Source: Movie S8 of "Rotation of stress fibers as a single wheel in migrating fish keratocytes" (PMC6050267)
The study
The authors image the actin cytoskeleton of live, crawling keratocytes (wound-healing skin cells) cultured from scales of the Central American cichlid Theraps nicaraguense, and ask what stress fibers contribute to migration. The lamellipodium at the front holds a dense meshwork of thin actin filaments; thick stress fibers lie in the cell body, almost perpendicular to the direction of migration.

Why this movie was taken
It tests local damage to stress fibers without a drug. Alexa phalloidin, which labels filamentous actin (shown in grey), was loaded into the live cell by electroporation. A portion of the stress fibers at the ventral surface was then hit with a pulsed 355-nm laser (10 Hz); in the matching figure this is from 17 to 32 s. No images could be taken during ablation, so there is a gap in the recording. A yellow circle indicates the ablated portion. Single panel, 30 times faster than real time; frame interval and scale are not stated for the movie.

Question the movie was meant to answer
Does the cell's migration, in speed or direction, change after part of its stress fibers is ablated, and if so, how?

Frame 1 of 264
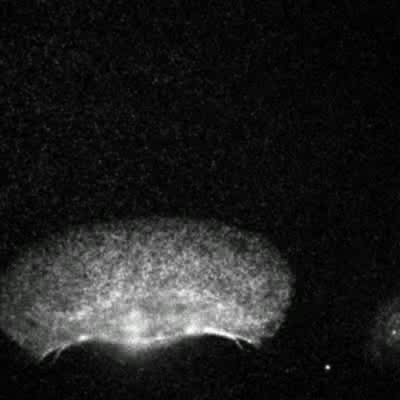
This keratocyte is an intact, polarized crawler, with its motility machinery split between a broad front and a contractile rear. Phalloidin marks filamentous actin: a fine, mottled network fills the wide lamellipodium behind a smooth convex leading edge, while the signal is strongest in the cell body and along the rear margin, where thick bundles run from side to side and fray into short strands at both rear corners. From other work on keratocytes, actin polymerization at the front pushes the membrane forward, adhesions hold the new network to the substrate, and myosin II contracts the rear network and bundles, helping to retract the trailing edge and disassemble old actin. Stress fibers lying across the direction of travel should pull the two flanks toward each other, and the frayed corners are probably where the rear bundles pull on adhesions.

The laser will cut part of these ventral fibers, testing whether their tension restrains, steers or drives the cell. No ablation mark is present yet, so this is the baseline. The nearly symmetric fan shape and scalloped but continuous rear suggest fairly balanced traction on the two sides and migration toward the convex edge, although a single frame cannot give speed or direction.

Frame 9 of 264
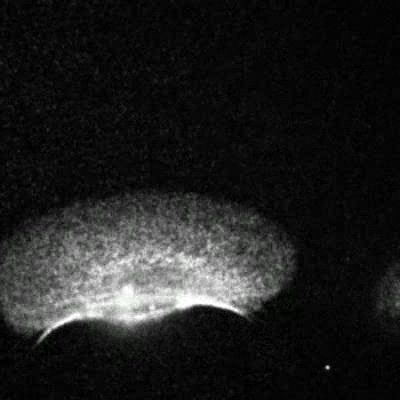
The intact cell is crawling steadily toward its convex edge, which confirms the direction suggested earlier and sets the pre-ablation baseline. Front and rear advance by similar amounts relative to a stationary speck on the substrate, so the fan shape is largely kept. Actin assembly at the leading edge is probably being matched by contraction and adhesion release at the back.

The rear corners do not release equally. One retracts well forward and its frayed strands merge into a smoother margin, while the opposite corner lags as a thin, curved actin-rich tail, probably still held by adhesions. Traction may therefore be less balanced than the first frame's symmetry implied.

Transverse bundles now stand out across the cell body, and the actin band in front of it forms a clearer arc. Myosin-driven compaction could produce this, but a small focus shift toward the ventral surface could also sharpen them. No ablation mark is present yet.

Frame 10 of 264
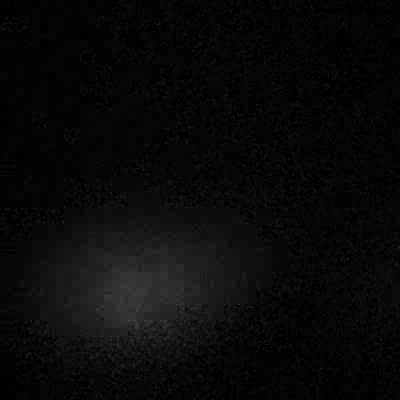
The actin cytoskeleton cannot be followed at this moment, and the sudden darkness should not be read as actin loss. The lamellipodial network, rear bundles, neighbouring cell and the inert speck on the substrate all vanish within one frame, leaving a faint, structureless glow over the cell body. Filament disassembly could not erase the speck or an untouched neighbour, so the detection path was probably interrupted, most likely at the start of the unimaged ablation period. No cut is visible yet.

If the pulses are being delivered now, they are probably severing tensed ventral bundles while the cell keeps crawling unseen. In stress fibers of other cells, cut ends recoil within seconds, so the fastest mechanical response may be missed here. What can be judged when the image returns is the lasting outcome: whether bundles are missing, whether the two flanks have spread or retracted unequally, and whether speed or heading differs from the steady baseline.

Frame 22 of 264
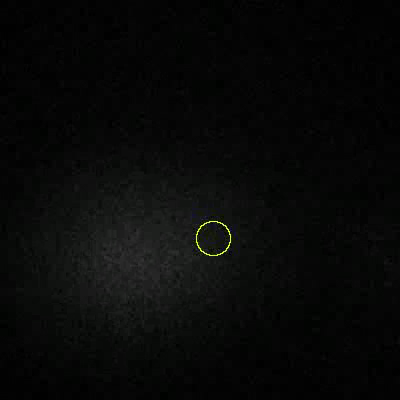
The keratocyte keeps crawling straight ahead while the laser is presumably at work on one flank. Phalloidin still shows only a blurred glow, so no bundle can be seen breaking, recoiling or surviving. But the glow's centre moves steadily toward the former leading side, by about as much per frame as the cell's signal did before the blackout, with almost no sideways drift. Its main drop in brightness comes at the start and then levels off, so it cannot be read as progressive actin loss. The ablation has not grossly stopped or turned the cell so far, although a blur this coarse would hide small or one-sided changes.

The circle appears partway through the dark period. It is an added mark, so its appearance does not show when the pulses ran. It lies well off the midline, so the damage should be lopsided. If the cut fibers carry myosin-driven tension, that flank would lose part of its inward pull and transmit less force across the body to the other side. Unequal traction could turn the cell, whereas an unchanged heading would suggest that the remaining bundles and lamellipodial network compensate.

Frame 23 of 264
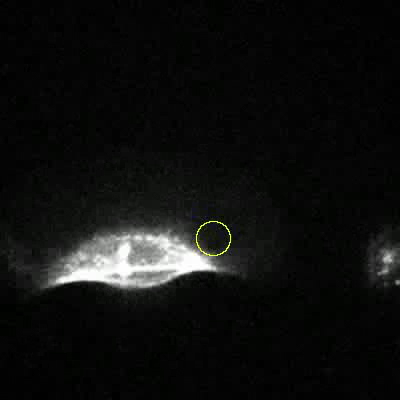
The keratocyte has come through the ablation period with its body intact and still polarized, but this first view lies above the plane of the damage. The inert speck on the substrate is not visible and the thin lamellipodium is only a faint haze, while phalloidin outlines an oval cell body with a bright rim. In keratocytes, stress fibers wrap around the cell body (PMC12582641), so the rim and the thick bundle running unbroken behind it may be the upper parts of that wrap. Both rear flanks still taper to drawn-out points, and surviving fibers probably still transmit tension between the two sides.

The circle sits at the outer front border of the bright flank. It contains almost no filamentous actin, but at this height neither does the rest of the lamellipodium, so the darkness does not yet show cut fibers, and the dense wedge of actin beside it need not be recoiled material. The dim lamellipodium likewise does not establish network collapse. The site of damage, and the cell's speed and heading, must be judged once the ventral surface is in focus.

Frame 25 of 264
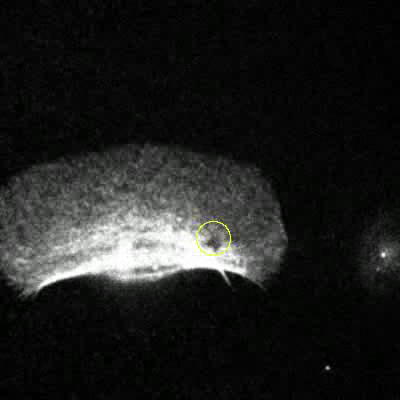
The keratocyte still has a complete lamellipodium and most of its rear bundles after ablation, with a small local wound in its ventral actin. The stationary speck is sharp again, so focus is back on the ventral surface, and phalloidin reveals a mottled network reaching a smooth, continuous convex edge.

Within the circle, a small, irregular patch lacks most filament signal, at the outer end of the transverse bundle zone. Actin borders it on all sides, so the pulses probably severed or detached some bundles, though bleaching may contribute. The rear-margin bundle bypasses the wound and may still carry tension to that flank, where a thin strand trails behind, probably held by an adhesion.

The flank has not visibly collapsed or sprung outward, but its rear is already lagging. Since the last clear view before the blackout, the leading edge has advanced by similar amounts on both sides, whereas the rear margin on the ablated side has gained only about two-thirds as much ground as the rest of the rear. Before ablation that same corner was the faster one. Release at the back is therefore the first step to become lopsided.

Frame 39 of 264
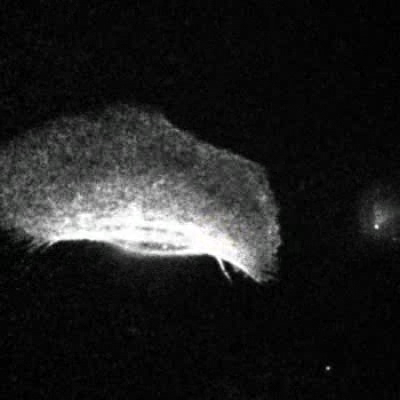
The keratocyte keeps crawling after the cut, but its two flanks no longer advance together: the ablated flank is stalling while the centre and the opposite flank move on. Relative to the stationary speck, the far rear corner released early and swept forward, whereas the rear corner and thin strand on the ablated side barely moved. The rear on the intact side keeps about its pre-ablation pace, the midline falls to a little over half of it, and the ablated side nearly stops, so the cell slows from one side. The rear margin has tilted by roughly ten degrees as a result, a geometry that could begin a turn toward the damage. The cell body still moves nearly straight ahead, however.

The leading edge shows the same imbalance. A shallow notch forms late between the advancing centre and the ablated flank, whose outer edge becomes ragged and draws in slightly. Weakened contraction probably slows adhesion release there, though laser damage to the membrane or front actin could also contribute.

The actin gap fills within about ten frames as the dense rear band moves into its position, so repair and being overrun cannot be separated. The mechanical imbalance outlasts the visible wound. A rear bundle still links the lagging corner to the body and may yet pull it free.

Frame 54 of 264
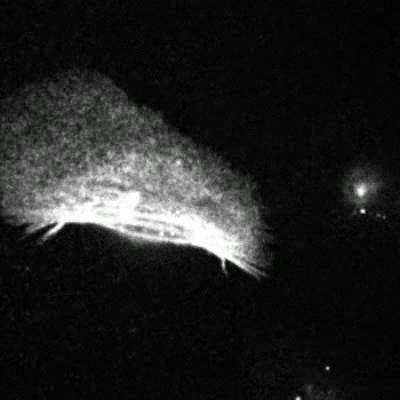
The keratocyte is losing its left-right balance: the lamellipodium keeps spreading on the intact flank at nearly its earlier pace, but net advance has stopped on the ablated flank and now at the midline too. On the damaged side the edge stays put or draws in slightly, and the stall spreads from there toward the intact side, so the shallow notch becomes a long oblique front, with the foremost point displaced toward the intact side. Actin assembly may be weak along the stalled edge, or offset by faster inward flow of the network.

The rear lags this protrusion, and the cell lengthens from front to back on the intact side. The cell body still creeps roughly straight ahead, at about a third of its pre-ablation pace, while the frayed strands at both corners stay almost fixed, probably by adhesion, and a thicker strand is drawn out at the intact corner. That corner released earlier but is now held again. The thin strand on the damaged side shortens late, suggesting partial release.

Surviving bundles still span the body, so transverse contraction is probably reduced rather than abolished. A faster intact flank could pivot the cell toward the damage, but no clear turn has occurred.

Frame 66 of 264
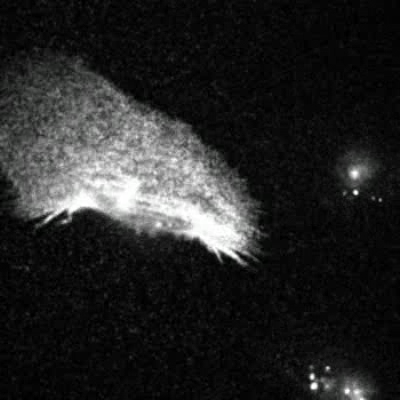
The keratocyte keeps crawling, but protrusion and contraction now point different ways. The foremost lamellipodium moves forward and toward the intact flank, away from the ablation, while the outer edge of the damaged flank draws inward. The oblique edge between them gains a little ground, so assembly there is not abolished. Meanwhile the rear margin and the bundles along it have tilted by some 15 to 20 degrees toward the damaged side. A pivot that way therefore remains possible, although the cell body still moves almost straight ahead and part of the intact flank is out of view.

The rear now catches up. Both corners advance, and late on a strand at the intact corner bends into a hook, suggesting that its adhesion let go and its tension was lost. Near the midline, the sharp rear-margin bundle gradually fades and the margin turns ragged. Bundle disassembly or a shift out of focus could explain this. Bundles ahead of it still reach the damaged flank and probably keep hauling that corner inward.

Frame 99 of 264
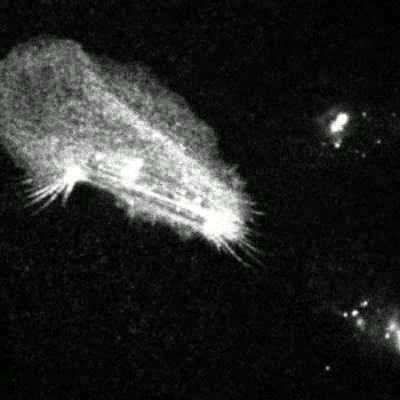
The keratocyte restarts protrusion along the stalled, oblique front, so its growth now leans back toward the ablated flank. A fainter lamellipodial lobe emerges near the middle of that edge and widens steadily, while the foremost tip on the intact side gains little. A denser actin ridge stays near the old edge, probably network compacted during the stall. The new lobe may be thinner or sparser, although freshly assembled filaments could also carry less of the loaded phalloidin.

The rear pivots too: the intact corner moves forward while the damaged corner hardly moves, tilting the transverse bundles further. Front and rear now favour the same turn toward the damage, although a full change of heading is not yet established. The cell body itself makes its slowest progress so far.

Several parallel bundles now connect both corners, where straight strands fan out, probably under tension. The earlier fading was therefore not lasting bundle loss; reassembly or refocusing could explain their sharpness. Behind them, a faint ragged margin lags.

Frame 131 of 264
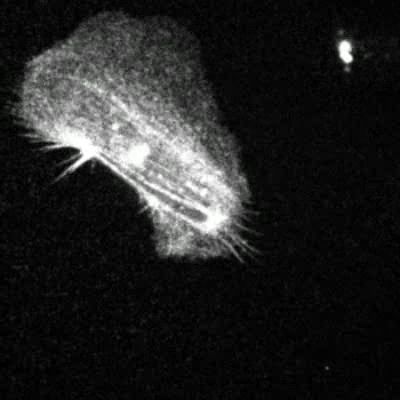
The keratocyte is pivoting around its damaged corner, so the turn toward the ablated flank gains support. That corner stays nearly fixed while the intact corner moves forward and inward, steepening the tilt of the bundles joining them to about 30 degrees. The intact flank's outer edge also draws in, leaving straight strands that are probably retraction fibers anchored by adhesions. Meanwhile the new lobe widens into a broad lamellipodium. The dense ridge marking the old stalled edge stays almost in place, as expected if new network is added ahead of actin gripped by the substrate.

The cell also protrudes backward. Within the first third of the interval, a sheet of mottled actin begins to grow behind the bundles beside the damaged corner, so the margin that had lagged there turns into an advancing edge. In models of keratocyte motion, contraction pulls the boundary inward against actin protrusion (PMC5705165); local weakening could permit this lobe, although the bundles still look continuous and a delayed effect of the laser cannot be proven.

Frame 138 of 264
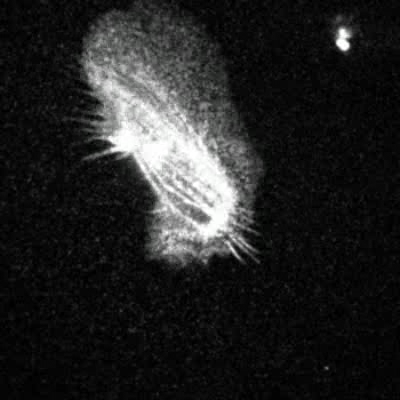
The keratocyte is rapidly pulling in its intact flank, and this swings the cell further toward the ablated side. The flank's outer edge starts slowly, then sweeps inward and leaves a row of straight retraction fibers, probably tethered by residual adhesions. The intact corner follows, while the damaged corner and its strands barely move. The bundles between the corners shorten and tilt more steeply, as expected if surviving stress fibers are still contracting against a firm anchor on the damaged side.

Phalloidin brightens mainly in the cell body, probably because myosin compacts its actin, though focus may contribute. The old ridge, which I described as gripped in place, is now drawn inward and resolves into several fine parallel strands, suggesting network being bundled as that grip fails.

The lamellipodium keeps extending on the damaged side, so protrusion and retraction now favour the same turn. The rear lobe persists, but its edge becomes ragged and ridged, probably through ruffling or local contraction.

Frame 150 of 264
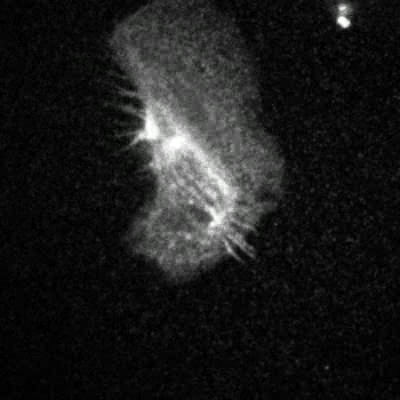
The keratocyte completes the fast inward pull of its intact flank, and the sweep slows once that flank has drawn in. Phalloidin is densest near the intact corner as it arrives, and the band joining it to the damaged corner has swung steeply, to about 50 degrees from its original lie. Surviving bundles still run between the corners, and the retraction fibers at the damaged corner stay put, so the band is probably still pulling against that anchor.

The drop in signal does not report actin loss. Midway the cell body dims in one frame while the lamellipodium brightens slightly, and afterwards the whole cell fades together; a focus change followed by general dimming explains this better than bundle disassembly, and it also blurs the rear bundle late on.

The lamellipodium widens on the damaged side, with the band lying increasingly across this new direction. This strengthens the case for a turn toward the ablation.

The rear lobe also grows, first backward and then toward the intact side. Its ridges vanish in the same single frame as the focus change, so its smoothing may not be real. The cell now protrudes on both sides of its contractile band, which may slow its net travel.

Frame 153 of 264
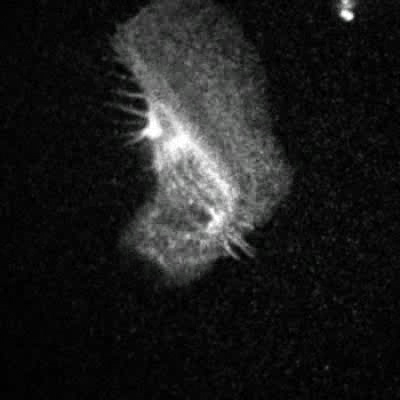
The keratocyte continues turning toward its damaged side, with protrusion and retraction still cooperating. The lamellipodium there advances and fills a shallow indentation, giving a smoother edge. Opposite it, the intact flank still draws in slightly, leaving exposed retraction fibers that are probably held by residual adhesions.

The contractile band is still organized. Phalloidin shows dense foci at and near the intact corner, and fine parallel bundles still run from there to the damaged corner, where the strands barely move. The whole cell dims and then recovers within this short interval, far more uniformly than local filament turnover would predict, so imaging fluctuation is likely. Surviving fibers can probably still transmit tension between the anchors.

The rear lobe persists but gains little, while the bundles remain in place beside it. Rear protrusion therefore does not require the bundles to disappear.

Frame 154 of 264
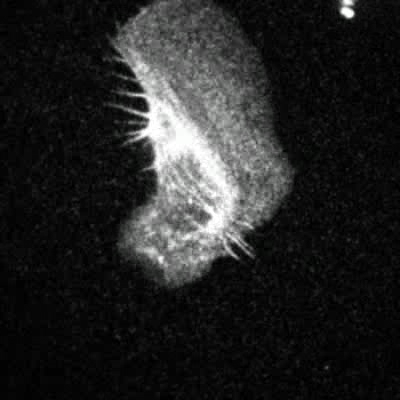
The keratocyte barely moves in this single frame step, but its contractile system is seen more clearly and is evidently still assembled. The phalloidin signal brightens across the whole cell at once, while retraction fibers and bundles sharpen and the cell outline hardly shifts. That points to refocusing on the ventral surface, probably with an intensity change, rather than sudden actin assembly.

Fine parallel stress fibers run from the intact flank toward the damaged corner and converge there, where the anchored strands stay in place. They can still transmit force between the two ends of the band. The compact focus at the intact corner no longer stands out from a broad dense zone, so it may have been material above the ventral plane rather than a contracted bundle end.

More retraction fibers are now resolved along the intact flank, suggesting many small residual adhesions resist its withdrawal. The rear lobe persists beside these bundles, so their loss cannot explain it.

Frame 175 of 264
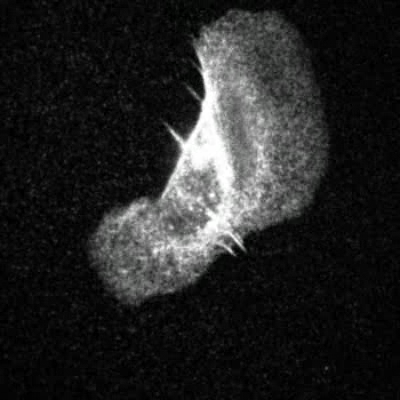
The keratocyte has now turned well toward its ablated flank, with a reoriented front and rear. The lamellipodium advances on the damaged side and its remaining corner rounds into one smooth convex edge, while the intact flank's tip and side are drawn in. Most retraction fibers along that flank disappear, presumably as their adhesions release, leaving a taut, concave margin. One persistent fiber still pulls this margin into a kink, showing local resistance to retraction.

The dense actin band swings until it lies nearly across the new direction, the usual stress-fiber arrangement in these cells. The fine bundles behind it become speckled, probably through disassembly or a slight focus shift. A diffuse actin ridge also appears inside the lamellipodium, separated from the band by a sparser zone; this may be network compacting into an arc.

The damaged corner's strands shorten only slightly, so it remains the pivot. The rear lobe expands away from the new front into a smooth-edged second lamellipodium. The turn is clear, but polarity is divided, and opposing traction may limit net travel.

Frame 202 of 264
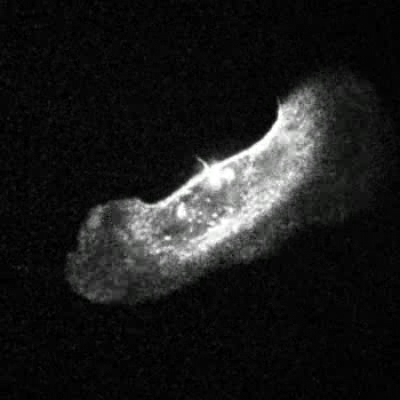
The keratocyte's damaged corner, which had acted as the pivot, lets go, and its two opposed lamellipodia begin joining into one front. The corner's anchored strands shorten gradually, then disappear, presumably as their adhesions release, and lamellipodium fills the notch they had held. The new edge faces past the old pivot, so the turn toward the ablated side continues. I described the rear lobe as dividing polarity, but it is now becoming one wing of the reoriented front.

The old dense band thins and breaks up while the rear margin stays sharp, so disassembly or dispersal is likely. A taut actin cable now lines the whole concave rear, and a new dense zone parallels it behind the front, probably network compacted by myosin across the new direction.

The intact tip keeps retracting, and its last prominent retraction fiber shortens. The outer lamellipodium's abrupt late dimming is probably defocus, because its faint outline remains.

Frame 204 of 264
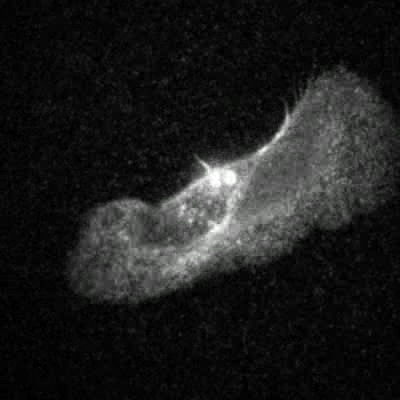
The keratocyte is probably still creeping in its new direction, but most of the change is a new view of the same cell. Phalloidin dims across the cell and then partly recovers while the outline is largely kept. The wing whose outer part had faded reappears as a broad, mottled lamellipodium, which confirms the defocus reading: its actin network had not collapsed. The cell body loses much more signal than the lamellipodium, and fine strands on the substrate come into view, so the plane has probably settled nearer the substrate than in the last view, although overall sharpness is poorer.

The cell body now stands out as a rounded compartment with an actin-rich rim and two compact foci at its rear, whose height cannot be told from one plane. It sits off-centre, away from the larger wing. The dense front-parallel zone largely gives way to this rim, so my contractile-zone reading may partly have described the body's border.

Beside the larger wing, the concave rear edge is lined by longer, finer retraction fibers, suggesting retraction against lingering adhesions. The rear cable's fading should not be read as lost tension.

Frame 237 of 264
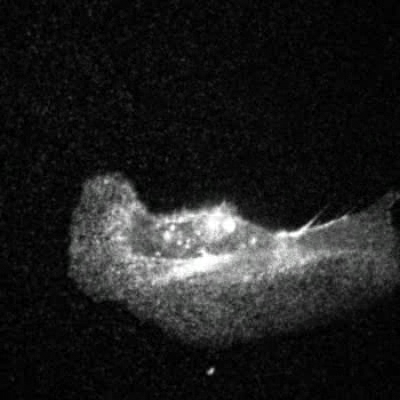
The keratocyte is now crawling clearly in its new direction, and its larger wing does most of the moving, so the long axis swings round toward the smaller wing. The larger wing's front advances while its concave rear retracts, slowly at first and then faster. Late on, that rear buckles into a sharp kink close to the dense actin band, as retraction fibers angle behind it; a locally failing adhesion under cable tension probably caused this. The cell body follows, so protrusion and retraction are again coupled there.

The front-parallel band reappears as a long, straight bundle reaching well beyond the body into the larger wing. This corrects my suggestion that it partly traced the body's border and supports contractile actin rebuilding across the new direction, though refocusing sharpened it. By the end its far portion looks diffuse.

The smaller wing hardly advances at its front and protrudes steadily backward alongside the body. Polarity is therefore not fully settled, and this lagging wing probably acts as a new pivot.

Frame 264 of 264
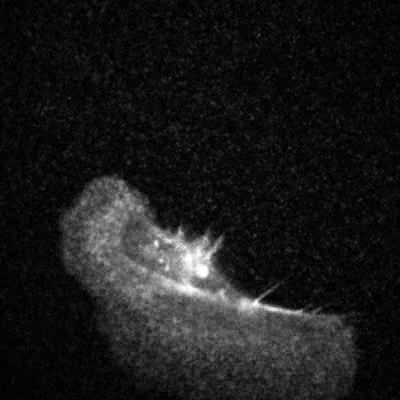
The keratocyte keeps turning: the larger wing swings forward around the smaller one, and the cell body follows. The larger wing's front advances out of view while its outer side draws inward. Its rear kink smooths into a taut, actin-lined arc, still drawn back at the outer corner. That corner then gives way quickly, probably as adhesions release under tension, and the rear straightens with a row of short retraction fibers behind it.

The smaller wing's tip barely moves, supporting the new-pivot reading, although its earlier backward protrusion has largely stopped. The transverse band rotates with the body and thins, lining up with the larger wing's rear cable; some thinning may be defocus. Spikes lengthen behind the body, suggesting it is also being pulled off lingering attachments.

Overall, this cell stalled on the ablated flank, slowed, then turned toward it until its heading was roughly reversed, and its body now covers about half as much ground per frame as before the cut. Lopsided loss of stress-fiber tension is a plausible cause. A companion cell irradiated just beside its fibers kept its heading and pace, which makes a general laser effect less likely, but one cell of each kind cannot exclude spontaneous turning or local collateral damage.

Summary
The keratocyte couples lamellipodial actin assembly at its front to contraction and adhesion release at its rear. Times are frame numbers because the interval is not stated. In frames 1–9 the intact cell crawled steadily toward its convex edge. Imaging was dark in frames 10–22, but the blurred glow kept moving straight ahead at the earlier pace. By frame 25 phalloidin showed a small actin-poor patch at the outer end of the bundle zone on one flank, with most rear bundles intact and the rear on that side already lagging. The patch filled by about frame 35.

The ablated flank stalled in frames 25–54, and the stall spread to the midline of the front, while the opposite flank led until about frame 66. The damaged corner stayed anchored as the intact corner swung inward, fastest in frames 131–143. Protrusion widened on the damaged side, and a rear lobe grew from about frame 108. By frame 175 the cell had turned well toward the ablation. The old pivot released by about frame 196, and both protrusions merged into one front. A transverse bundle was prominent across the new direction by frame 237. By frame 264 the front faced roughly opposite to its original heading, with the larger wing swinging around the smaller. Abrupt dimming at frames 143–153 and 202–217 reflects focus and intensity, not actin loss.

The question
Yes for this cell: both direction and speed change after ablation. It turns toward the ablated flank. The transverse band tilts by about 15 degrees by frame 61, 30 by 133, 75 by 169, 125 by 205 and 180 by 241. It also slows. Ground gained per frame at the midline or cell body falls to a little over half the pre-ablation value in frames 25–37, about a quarter in 37–64 and about a sixth in 64–128, then recovers to about half in 220–264. The slowing starts one-sided: the intact rear keeps its pace in 25–37 while the ablated rear nearly stops. A bright neighbour, probably an uncut cell, moves fairly straight and at a similar rate per frame throughout, and the substrate speck stays put, so drift or a change of frame rate is unlikely.

The paper's control movie (S9), irradiated just beside the fibers, shows a similar dark patch that fills within several frames. That cell keeps its pace, and its band stays within about 3 degrees for the 54 frames followed. This argues against a general laser effect and supports stress-fiber damage as the cause. A later review reports that such ablation turned the cell toward the ablated side (PMC12582641). Here it remains one cell of each kind, and spontaneous turning or local membrane or adhesion damage is not excluded.

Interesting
1. The damaged corner stays a pivot until about frame 196, long after the visible wound has filled. Reduced tension may slow adhesion release, letting surviving bundles pull the intact side around. The review proposes instead that stronger contraction on the intact side detaches adhesions and rolls the cell body faster there (PMC12582641). The pivot is clear; the mechanism is a guess. Traction-force and vinculin imaging, with equal laser doses beside the fibers, would test it.

2. A rear lobe appears beside persistent bundles (from about frame 108) and later becomes a wing of the new front. Local loss of contraction or membrane tension may license protrusion, without wholesale bundle loss. The lobe is certain; its link to ablation is weak, though the control cell shows none. Myosin imaging, more off-target cuts and local myosin inhibition could separate these causes.

3. A long bundle lies across the new direction by frame 237. The band's angle changes smoothly through about 180 degrees, so much of it may be the old band carried round by the turn rather than a new structure. Its thinning near frame 202 and later extension into the larger wing suggest some rebuilding, but focus changes leave this unsure. Photoactivated actin with volumetric imaging could distinguish new assembly from rotation.

